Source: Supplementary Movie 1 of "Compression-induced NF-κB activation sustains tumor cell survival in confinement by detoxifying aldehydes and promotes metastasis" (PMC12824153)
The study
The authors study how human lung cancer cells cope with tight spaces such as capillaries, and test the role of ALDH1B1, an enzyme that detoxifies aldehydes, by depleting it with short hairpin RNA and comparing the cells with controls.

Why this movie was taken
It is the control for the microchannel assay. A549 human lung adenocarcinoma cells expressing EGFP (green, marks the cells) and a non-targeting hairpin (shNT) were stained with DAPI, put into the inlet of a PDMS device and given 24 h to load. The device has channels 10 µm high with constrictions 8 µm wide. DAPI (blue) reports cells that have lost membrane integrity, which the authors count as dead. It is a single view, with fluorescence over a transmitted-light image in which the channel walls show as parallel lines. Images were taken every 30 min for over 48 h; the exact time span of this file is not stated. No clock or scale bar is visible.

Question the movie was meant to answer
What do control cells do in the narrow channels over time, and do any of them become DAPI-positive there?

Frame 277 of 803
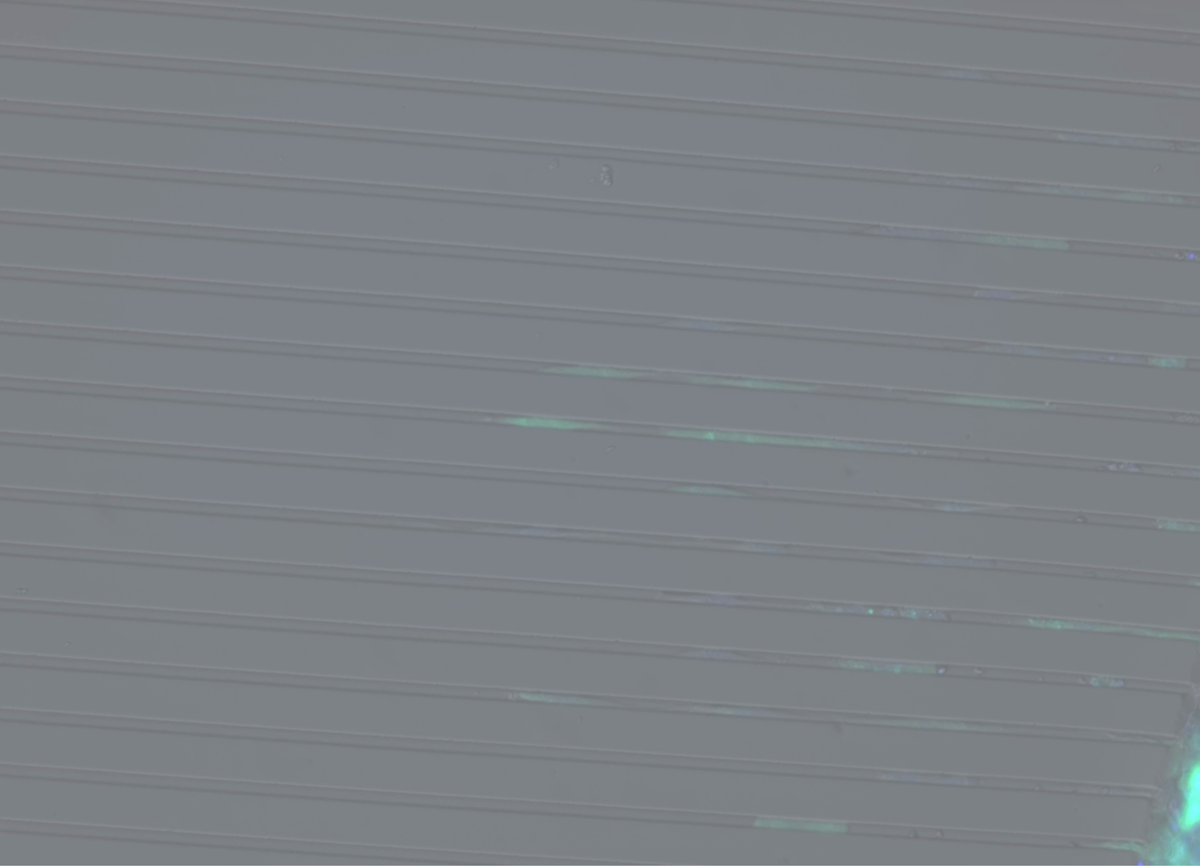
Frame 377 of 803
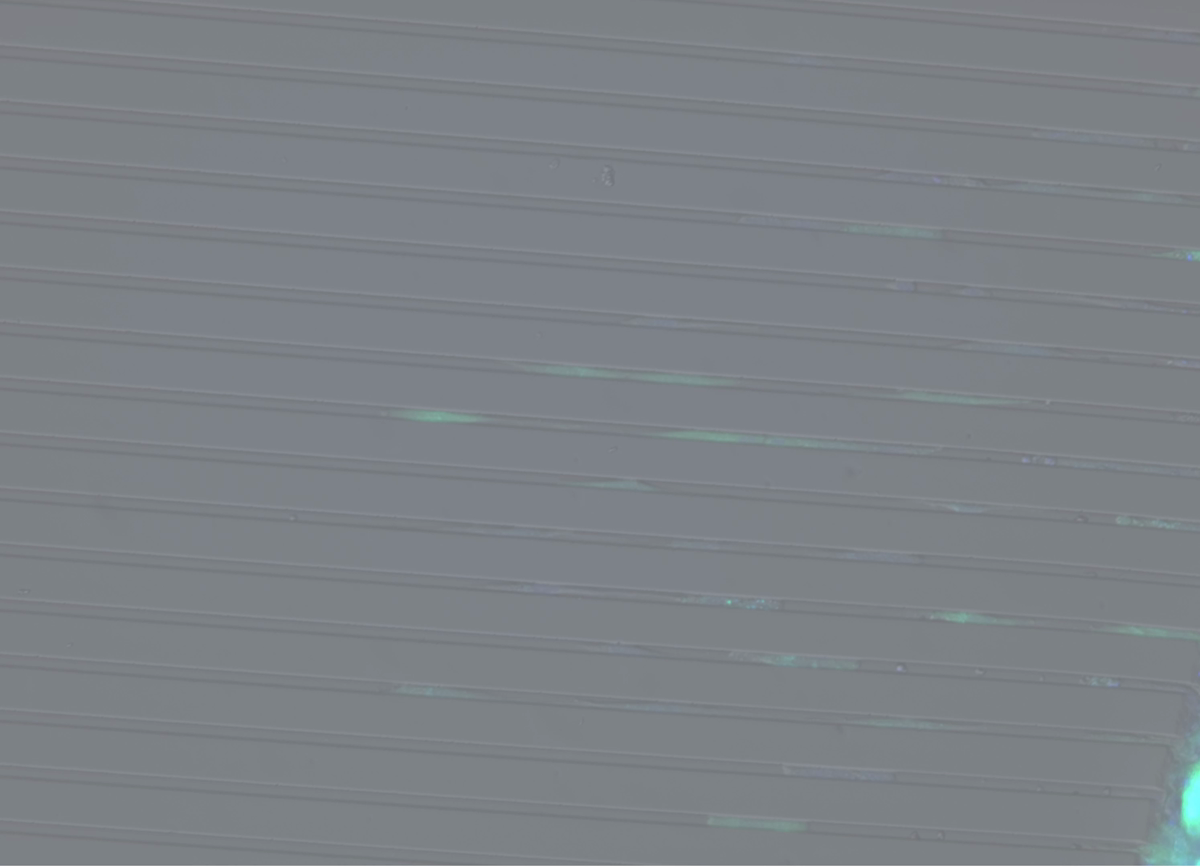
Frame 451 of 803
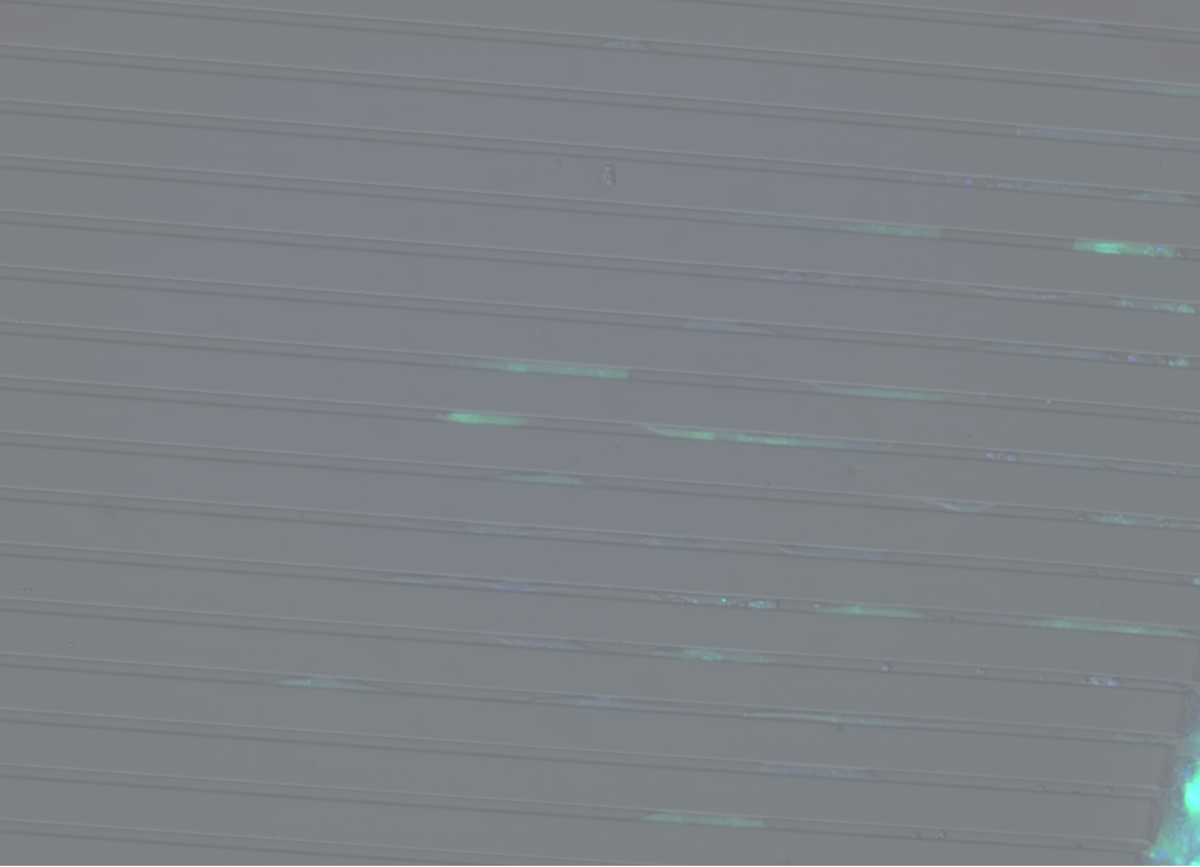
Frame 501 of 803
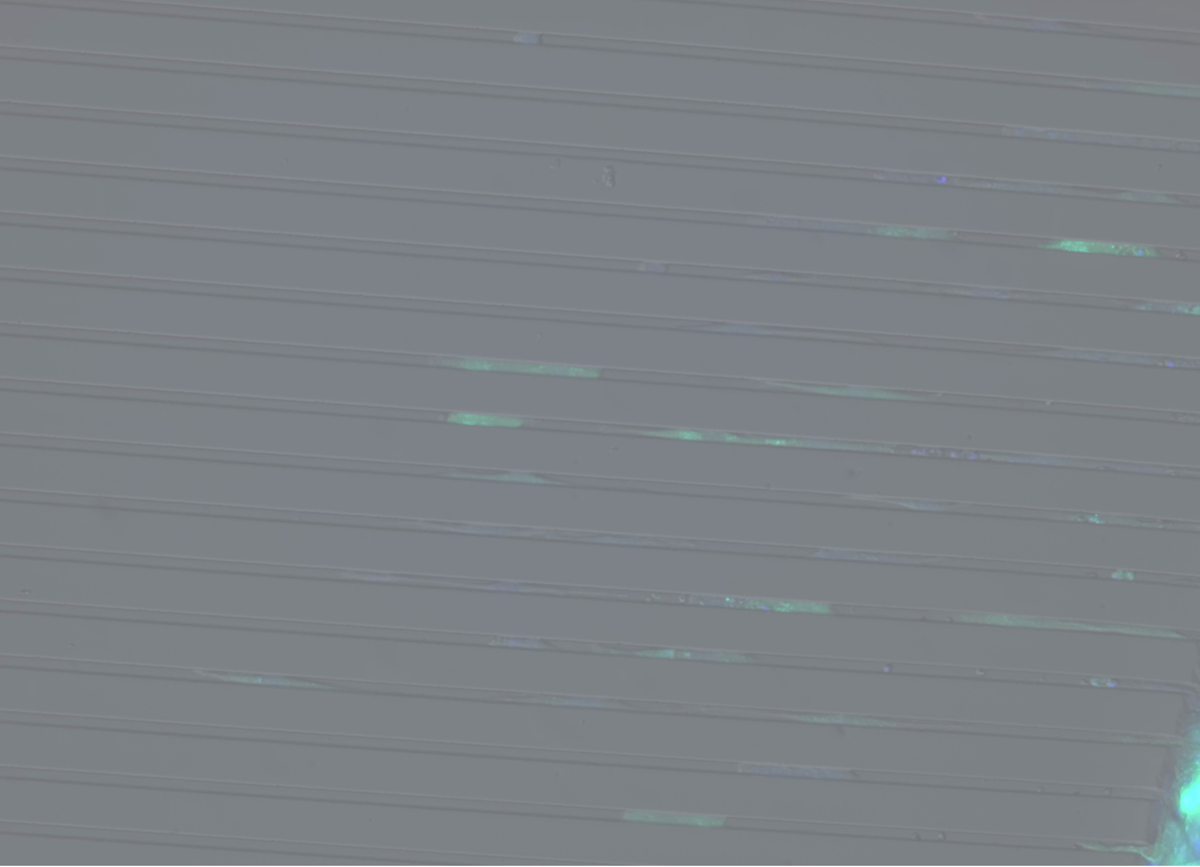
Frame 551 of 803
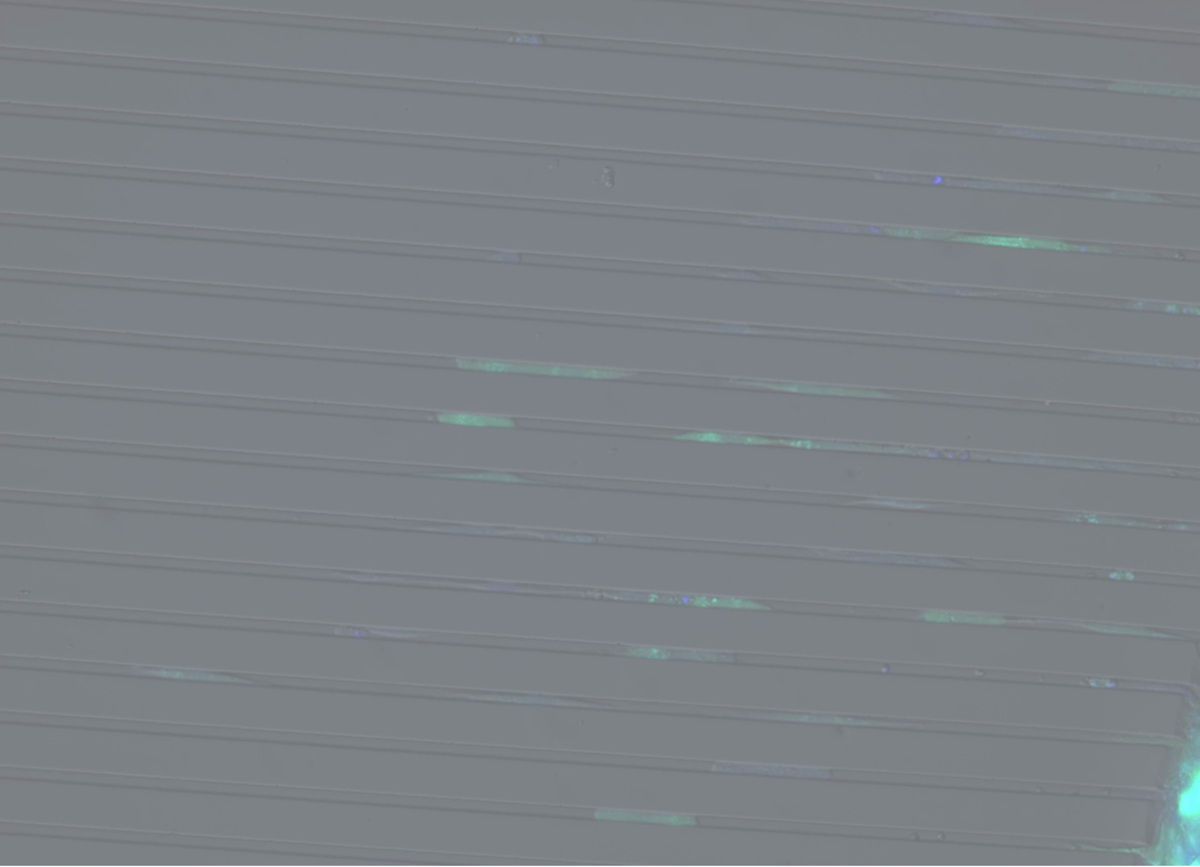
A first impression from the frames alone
A cell that recovered from rounding seems to shed a small DAPI-positive body from its rear and crawl on. Seen in frames: a small round body sits at the rear of this spindle around frames 271 to 293, follows it inward until about frame 361, then stays almost in place to the end as a compact DAPI-positive spot while the EGFP-positive cell moves deeper. Inference: the cell may have dropped a bleb, a torn-off tail or a DNA-containing fragment and survived, so not every DAPI-positive spot is a dead cell. The leader later carries a similar DAPI-tinted knob, so this may be a recurring event. Debris dragged briefly by the cell is the main alternative.

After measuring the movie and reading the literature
Stained body trails, then leaves, a living cell
A DNA-stained body that trails one crawling lung cancer cell was there before the cell was said to shed it and is more likely the remains of a neighbour, and similar bodies trail living cells in two channels of one other movie, though how they are moved was not tested.

A green lung cancer cell crawls along a channel with a small DNA-stained body at its rear, then moves on without it. The first reader suggested that the cell had shed part of itself. The body and its abandonment are real. The proposed shedding is not supported, but the body's parent cannot be proved: there is no membrane or histone label.

The body is present before the cited frames: it sits behind the cell from frame 199. A bead can be traced further back, to frame 119, where a dim neighbour's stretched nucleus condensed one image earlier and then vanished. That looks like a neighbour dying. The trace has a weak link. Between frames 149 and 199 the bead jumps, dims, and overlaps green signal from a following cell. I therefore put the dim neighbour at about 60%, with the following cell and the spindle itself at about 15% each.

From frame 225 to 359 the body moves 154 pixels and the cell rear 145, in step (r=0.87, 11 steps). Afterwards the rear goes 203 pixels and the body 13. Other debris in the channel stays nearly still meanwhile, which argues against simple flow.

Trailing bodies appear in one of three other movies, in two channels of Movie 4. In one, a living cell overlaps a stationary dead cell, and the dead cell's DNA body ends up at its rear and follows it both ways (r=0.93). In the other, a body follows a cell through reversals (r=0.73), sometimes moving farther than the cell across a gap, so flow may contribute. These were selected events and the tests ignore autocorrelation. Evidence against a general rule: many bodies are static, one in Movie 2 moves with no green cell beside it, Movie 3 shows no clear case, and a second corpse in the main channel moves without a green cell ahead of it. In Movie 2 bodies ride ahead of a cell.

The paper treats DAPI-positive cells as dead, and nothing found in it mentions moved remains. The nearest opened work shows astrocytes dragging corpses and embryonic epithelium pushing apoptotic cells. What would be new is remains moving with a migrating tumor cell in a channel: three trailing events in two of four movies, cause untested. The practical caution is small: a stained spot need not mark where its cell died. A histone label, a membrane label and faster imaging would settle it.

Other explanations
1. Shed by the spindle itself, at any time, ~15%. For: the link across fr 149-199 is weak; a faint tail nearly reaches the bead by fr 149; the body hugs the rear at fr 249-359; a permeable fragment could lose EGFP. Against: a DAPI+ bead is already separate at fr 119, beside a condensing nucleus.

2. Fragment of the following EGFP+ cell, ~15%. It carries a DAPI spot at x~1172 (fr 119) and forms the EGFP+/DAPI+ corpse at 1095-1120 from fr 237. For: EGFP overlaps the body at fr 163-213. Against: the main-movie body is otherwise EGFP-negative. It would still be a neighbour's remains.

3. Loose debris of unknown origin, ~8%.

4. Motion by displaced fluid rather than attachment (concerns mechanism, not origin): not excluded, ~25%. For: in Movie 4, y0=150, the body moves farther than the cell across a wide gap; in Movie 2, y0=492, a body moves from ~900 to ~1020 with no green cell beside it. Against: refractile blobs at x~977 and ~1040 (by eye) and the corpse (1119 to 1111, fr 239-575) barely move while this body travels.

5. Imaging artefact, <2%: visible in DAPI and transmitted light for dozens of images.

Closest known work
Nearest opened: PMC3312890 (passages read): astrocytes adhere to dead cells, drag them to the cell body and engulf them; a neuron also pulls a dead cell in. Same: living cells drag corpses. Differs: the dragging astrocytes do not migrate, on a flat dish.

PMC13522565 (passages read): in zebrafish embryos, epithelial arms push apoptotic targets and disperse them. Same: living non-professional phagocytes move dead cells. Differs: pushing in an embryo, no channel.

PMC10427377 (passages read): vertical confinement causes blebbing, nuclear fragmentation and apoptosis. Same: death in channels. Differs: no passage returned describes moved remains.

PMC6695441 (abstract opening only): non-professional phagocytosis is general. PMC7842913 (abstract only): Bartonella BepC causes rear dragging and fragmentation of host cells, nearest to self-shedding.

Left as new, if towing holds: remains co-moving with a migrating tumor cell in a microchannel and being left elsewhere. Not found in ten searches of openly licensed titles and abstracts.

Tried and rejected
Shedding at fr 248-293: rejected, the body is there before. Drift as the cause of co-movement: rejected (a few px in the main movie; excursions 126-176 px in Movie 4). First kymograph had the wrong slope, replaced by a check. Brightened views were saturated.

Measurements against towing as a general rule: many DAPI bodies in the kymographs are static; one in Movie 2 moves with no green cell beside it; in the main channel the second corpse moves inward from 1111 to 1015 (fr 575-803) with no green cell ahead of it, followed by faint DAPI material, so it may be pushed by a dim cell. In fr 119-237 body and rear co-move less tightly (r=0.78, 9 steps, gap 9-44 px).

Unresolved: at fr 625-687 the dim-green rear of the same spindle train, with a newly compact DAPI nucleus, separates and ends near x~740-760 while the bright front crawls on. Two cells in tandem or one losing its nucleus cannot be told apart; this is a better candidate for shedding. A DAPI spot ahead of the spindle (fr 99-237) is lost after overlap.

